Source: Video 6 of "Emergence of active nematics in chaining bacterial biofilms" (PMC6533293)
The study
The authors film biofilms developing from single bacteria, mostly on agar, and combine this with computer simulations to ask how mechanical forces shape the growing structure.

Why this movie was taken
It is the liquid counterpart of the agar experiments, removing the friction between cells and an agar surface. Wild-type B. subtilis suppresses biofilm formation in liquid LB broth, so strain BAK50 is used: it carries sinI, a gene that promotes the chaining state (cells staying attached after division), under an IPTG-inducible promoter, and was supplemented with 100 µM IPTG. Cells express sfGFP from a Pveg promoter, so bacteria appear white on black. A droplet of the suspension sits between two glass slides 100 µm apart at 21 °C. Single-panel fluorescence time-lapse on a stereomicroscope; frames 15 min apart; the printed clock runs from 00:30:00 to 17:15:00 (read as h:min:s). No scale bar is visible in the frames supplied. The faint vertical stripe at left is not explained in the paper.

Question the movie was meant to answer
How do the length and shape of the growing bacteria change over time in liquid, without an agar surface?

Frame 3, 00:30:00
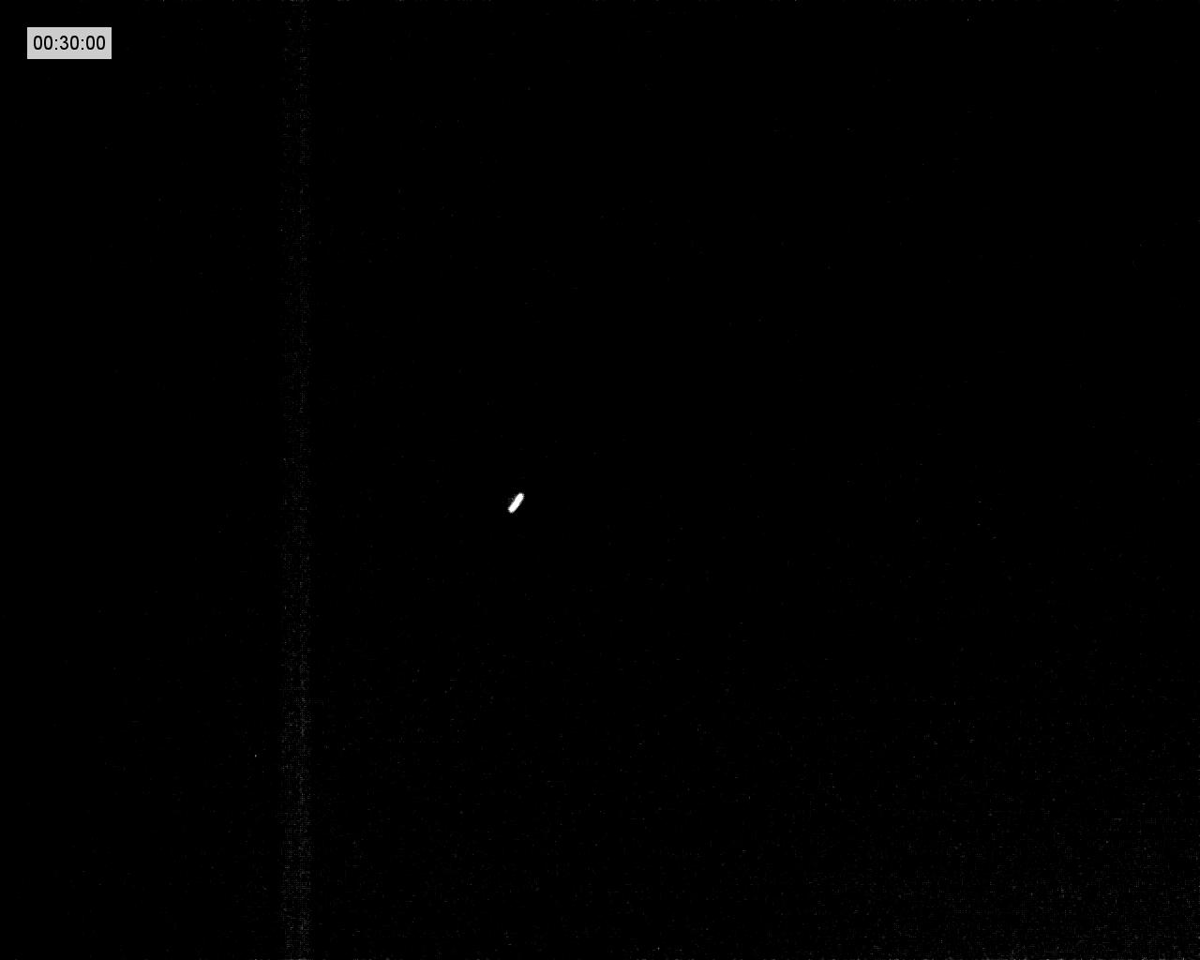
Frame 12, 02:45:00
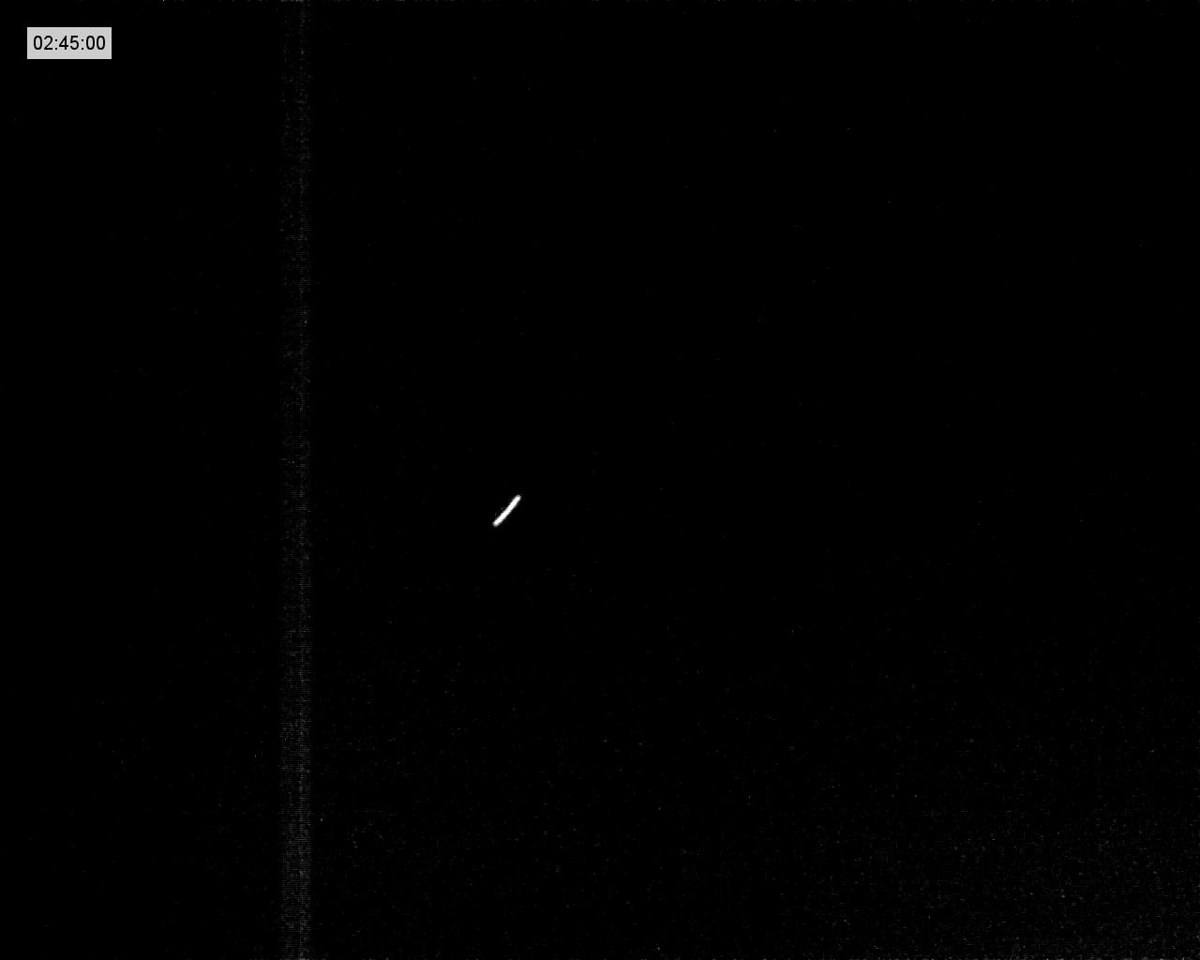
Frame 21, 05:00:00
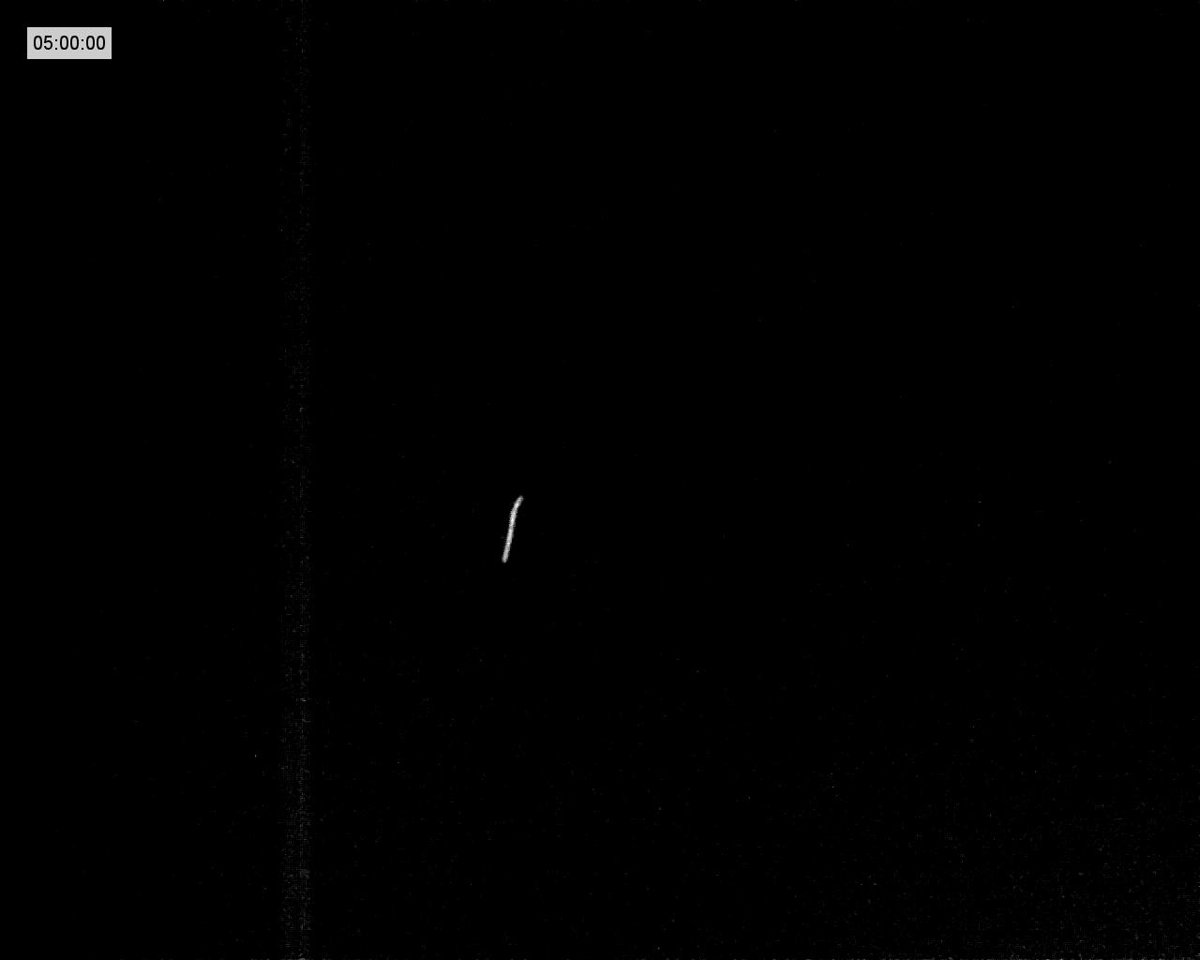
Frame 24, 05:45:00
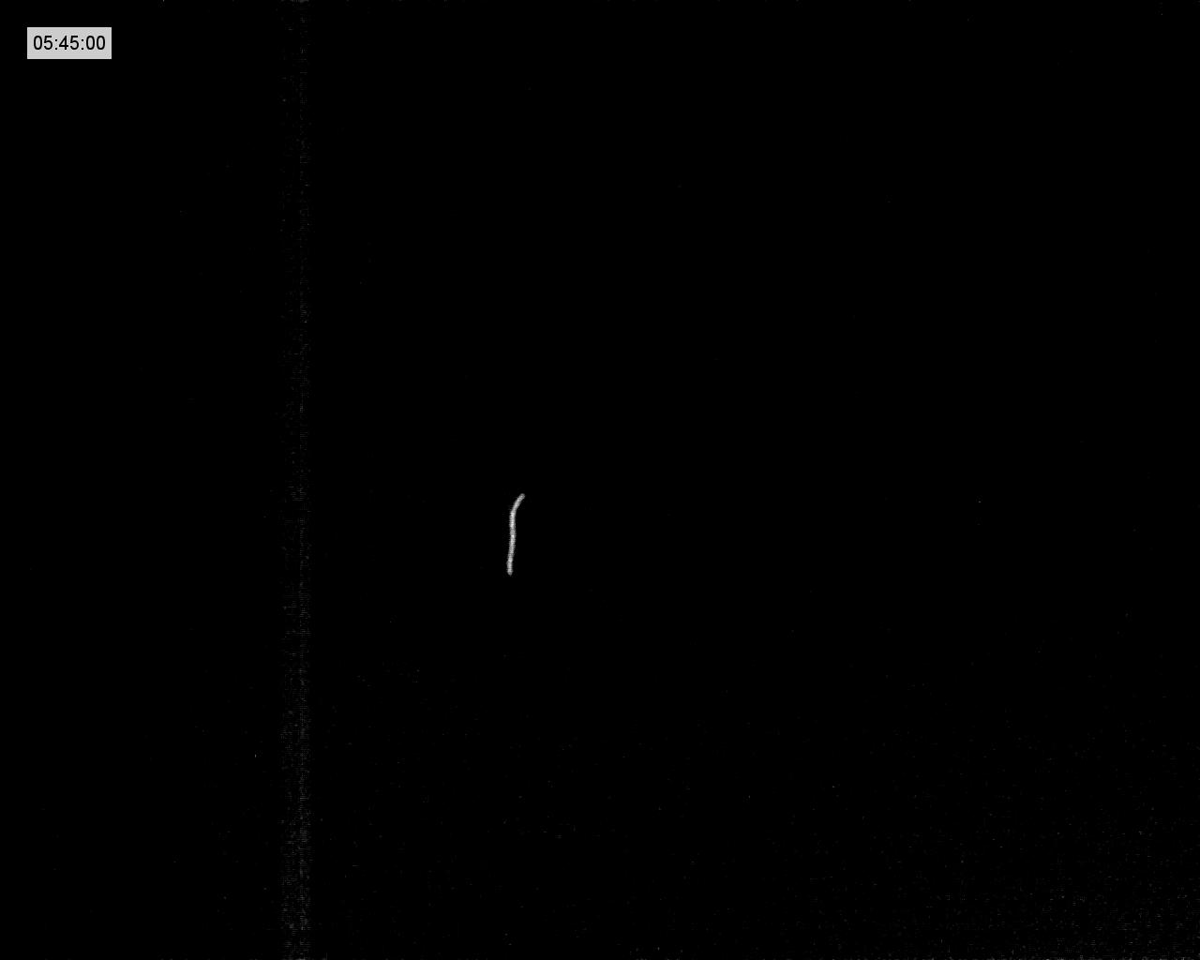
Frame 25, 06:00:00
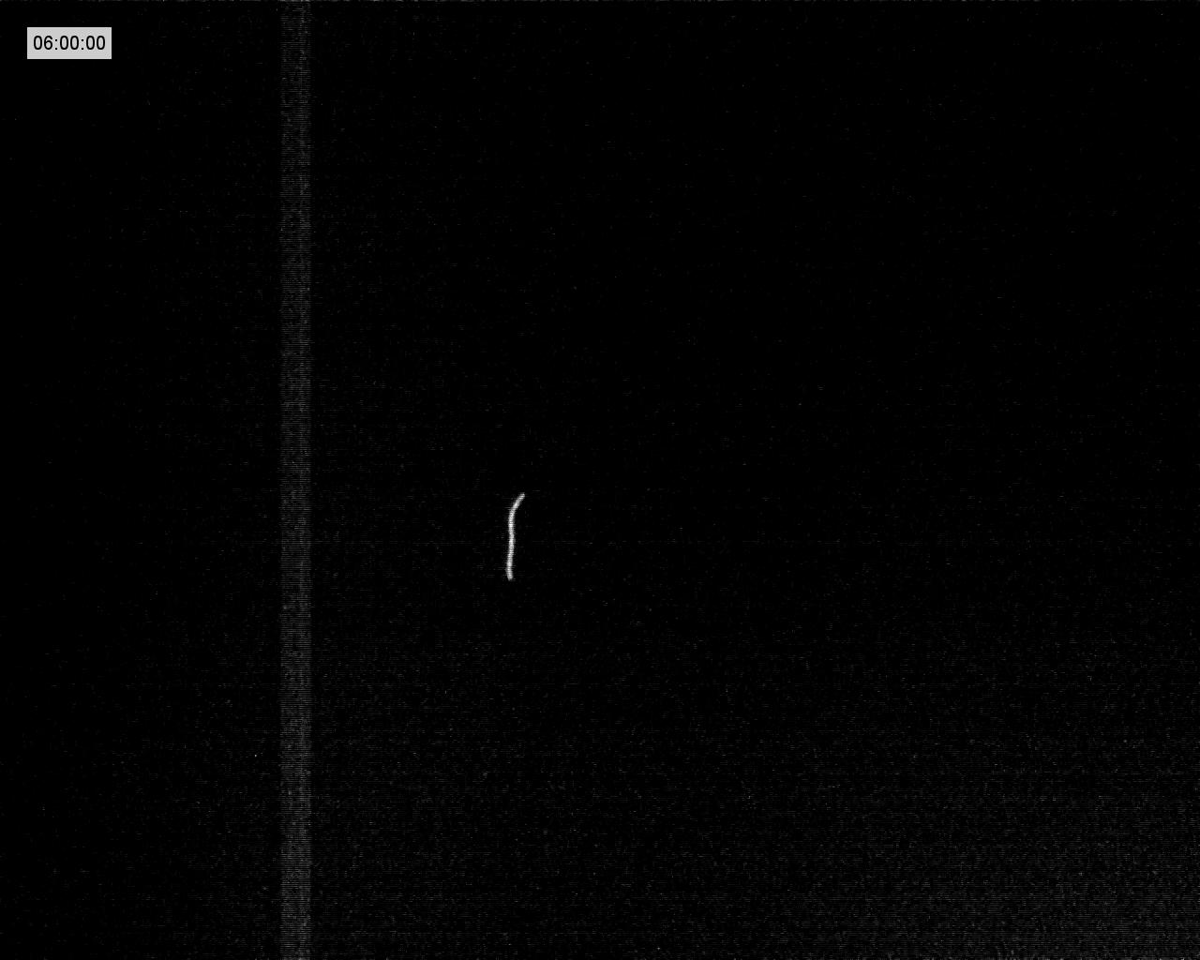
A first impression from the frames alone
The early filament moves too little for a freely suspended bacterium. Seen: for hours the short filament stays within a small part of the field and changes direction only by modest steps, with one end nearly fixed until 06:15. Known: Brownian motion in watery medium should turn a rod of a few to about ten micrometres through large angles, and shift it by body lengths, within minutes, so frames 15 minutes apart should show nearly unrelated orientations. Inference: the founder is probably settled on or stuck to glass. The early part may therefore not be a friction-free control, and the first bend at 04:45 may come from a held cell. Size is assumed, because no scale bar is visible.

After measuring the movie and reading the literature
Chain in liquid starts held near one end
In the one film meant to show a bacterial chain growing freely in liquid, the founding cell and young chain stay almost still near one end for about eleven hours, most likely because they are stuck to a surface, and then loosen over the following hours.

The first reader saw that the young chain in the liquid movie hardly moves and suspected that it was stuck. Measurement confirms the stillness and supports the suspicion, in one chain of one. Tests that would settle the cause (depth, passivated glass, killed cells, a second young chain) cannot be run on this material.

As the cell grows from about 4.4 to 14.7 um (frames 1-19), its upper tip stays within 0.41 um rms while the other end advances, and it turns 4 degrees rms per frame. Until frame 45 (11:00) the tip creeps outward, but a point 16-28% of the way along stays within about half a micrometre. In frames 35-45 the far half swings 13.6 degrees per frame against 3.0 at the top.

The size is no longer assumed. Fig. 2g is probably the last frame rotated; its bar gives 0.266 um per pixel, although other frames fit at less plausible scales. Growth (e-fold 187-221 min; the paper gives 150) supports the clock. A free rod would then turn 293 degrees rms per frame early on, and in 500 simulated runs no point along it stayed within 17 um. Matching the movie needs mobility about a thousand to ten thousand times below that in water; closeness to a wall cannot supply that. On agar, one chain also shows a stationary point, first near one end and later near the middle, while later liquid bundles move freely.

Between 11:00 and 11:15 the tip jumps 7.3 um and a long-lived kink straightens. This is loosening, not a clean release: stationarity fades over the next two hours, and the chain's centre still moves less than a free chain should until at least frame 54.

The best explanation is a surface hold near one end, probably adhesion to a glass slide. The hold is well supported; the surface and the bond are inferred. The bend at 04:45 lies beside the held part, as the first reader suggested, but this is only a coincidence in place.

At least the first eleven hours are therefore not the friction-free control intended, and the paper does not say so in the passages and figures read. The chain may still be partly held when it passes the agar buckling length of 138 um. The later, clearly moving chain of 190 um or more shows no local loop, so the paper's conclusion retains support. Adhesion that pins one pole or shapes growing filaments is known in other bacteria. This is a caveat, not a discovery.

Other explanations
1. Free but slow: needs 1,000-10,000 fold lower mobility than water; wall drag gives only a few fold (established knowledge), and Movie 7 is mobile. Under 3%.
2. Settled on glass but unbound: would still rotate tens of degrees per frame when short (the 10-fold slowed runs give 93 deg in frames 1-19). About 5%.
3. Gel or secreted matrix holding the chain: the lower arm sweeps 13.6 deg per frame while the top turns 3.0, so any gel would have to be local. About 5%.
4. Held by debris, droplet edge or an unlabelled cell: not excluded, about 15%; the control is equally imperfect.
5. Wrong clock or repeated frames: continuous growth at a plausible rate. Under 1%.
6. Re-centring or drift correction hiding motion: cannot hide rotation. Under 2%.

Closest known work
Nearest opened: PMC6274349 (passages): filamentous E. coli bound in microfluidic channels; strong adhesion makes growing filaments buckle and loop, weak adhesion leaves them straight. Same: substrate adhesion shapes a filament growing in liquid. Differs: flow, fimbriae, another species.
PMC5856753 (passages; cited by the source): single E. coli and P. aeruginosa adhere more strongly at the old pole, so growth displaces the cell centre. Same: one end stays put. Differs: Gram-negative cells under agarose; pole age unknown here.
PMC5491521 (not opened, abstract): confined Brownian motion of bacteria tethered to glass.
Source PMC6533293 opened.
Left as new: only that one chain in this published liquid control was held for about 11 h, which the paper does not state.

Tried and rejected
- My first draft claimed a clean release at 11:15 and a free chain at the 138 um buckling length. A check spoke against both: stationarity fades over frames 46-54 and centroid steps stay below free diffusion. Withdrawn.
- A lab-point test finds some point within 0.26-0.71 um in every four-frame window up to frames 54-57, but four similar smooth curves easily share a point, so it cannot show continued anchoring.
- One constant bound fraction for frames 6-45 (0.92 um) fits worse than separate fractions (0.32-0.58 um).
- Mask overlap failed in noisy early frames of the main movie.
- Search for a fixed drift dot in Movie 1 failed (wrong window).
- Scale from Movie 7 and Fig 2h rejected: different zoom.
- Large late turns (up to 53 deg per frame, a check, partly truncated traces) exceed thermal expectation and may mean currents; not pursued.

